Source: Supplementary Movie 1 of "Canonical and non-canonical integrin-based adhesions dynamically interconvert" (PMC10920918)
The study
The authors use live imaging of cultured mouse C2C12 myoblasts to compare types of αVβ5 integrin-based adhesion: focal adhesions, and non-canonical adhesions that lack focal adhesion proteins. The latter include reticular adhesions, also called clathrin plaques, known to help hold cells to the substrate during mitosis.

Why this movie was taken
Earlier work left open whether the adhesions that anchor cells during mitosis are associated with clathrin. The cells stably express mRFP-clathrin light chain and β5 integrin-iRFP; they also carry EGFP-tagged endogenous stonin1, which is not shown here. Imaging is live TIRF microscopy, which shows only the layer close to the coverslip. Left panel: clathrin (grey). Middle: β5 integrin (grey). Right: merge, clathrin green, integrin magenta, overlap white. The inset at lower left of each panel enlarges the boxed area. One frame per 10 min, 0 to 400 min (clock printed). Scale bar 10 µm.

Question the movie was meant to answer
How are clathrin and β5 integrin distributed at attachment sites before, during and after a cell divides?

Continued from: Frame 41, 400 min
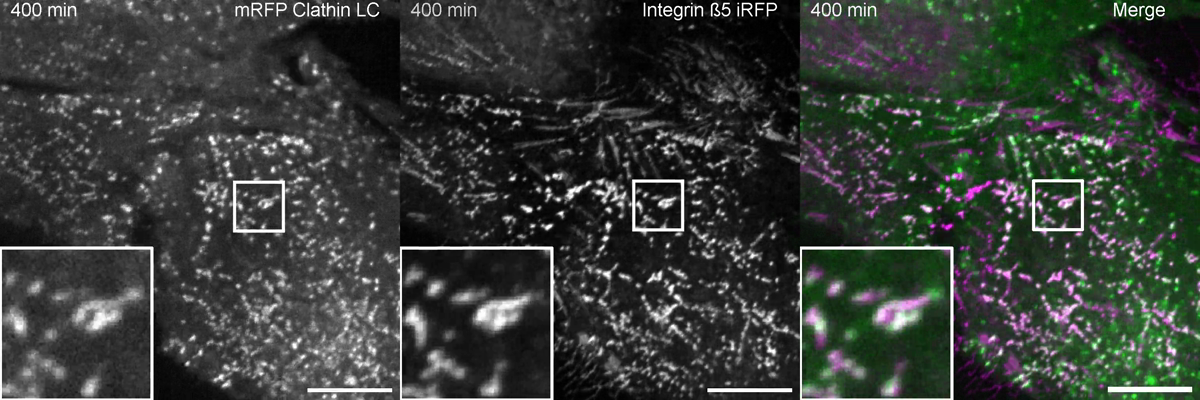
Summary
The myoblast holds to the glass through αVβ5 integrin sites that persist for hours, while clathrin on them comes and goes. In interphase (0-40 min), clathrin partly coats central β5 clusters and some border streaks and also forms many separate puncta, probably endocytic pits. As the cell rounds (50-130 min), its base shrinks and clathrin puncta on β5 rise from under half to nearly four-fifths. β5 stays in place across the former footprint but dims there, losing clathrin wherever the body withdraws; under the remaining base clathrin stays and some clusters gain β5. That base holds until 150 min, starts to uncoat and lengthens at 160 min and gives way to two daughter footprints by 170 min. The daughters respread over the old β5 sites and recoat many of them, including the inset cluster by 180 min, the central arch by 190 min and bare clusters near the neighbour by 260 min. Later, long β5 streaks form with little clathrin at first, and some gain it by 350-400 min. When the daughters' boundary shifts at 340-360 min, one arch limb loses its clathrin and stays bare to 400 min although membrane covers it again.

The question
The movie answers the distribution question clearly for this one cell. Before division (0-40 min), β5 sites are mixed, some coated and some not. During rounding there are two populations: coated β5 under the body (70-150 min) and β5 without visible clathrin around it. After division (170-400 min), β5 sites persist and clathrin returns unevenly. Whether mitotic anchors are clathrin-associated is answered only partly: both kinds of site are present, but the movie does not show which carries load. Mitotic stage is inferred from shape, no focal adhesion marker is shown, and TIRF cannot tell whether peripheral β5 lies on retraction fibres or was left on the glass.

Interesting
1. β5 sites lose clathrin as the myoblast's edge passes (50-90 min) and where the daughters' boundary shifts (340-360 min). Cover by another cell does not restore it: the neighbour lies over abandoned β5 for hours without coating it, and the larger daughter leaves its sister's arch limb bare. The integrin may have to sit in the covering cell's own membrane. I am fairly sure of the pattern, not the cause. A membrane marker in one cell only, or mixing cells with differently tagged β5, would test it.

2. The inset β5 cluster keeps its place and shape (about 2 by 1 µm) through division, dims by about a third while uncovered, and recovers as a daughter recoats it. Inherited integrin may template plaques and guide respreading. Reuse of the site is well supported; guidance is a guess. Photoconverting β5 before mitosis would show whether the same molecules persist, and removing retraction fibres would test guidance.

3. A long, focal-adhesion-like β5 streak gains clathrin at 270 min, loses it by 310 min and regains it from about 350 to 400 min. Another movie of this study shows streak-shaped β5 adhesions losing paxillin and gaining stonin1 over two hours, so this streak may be converting between adhesion types. I am sure of the clathrin, unsure of the conversion. Imaging paxillin and stonin1 with clathrin at such streaks would test it.

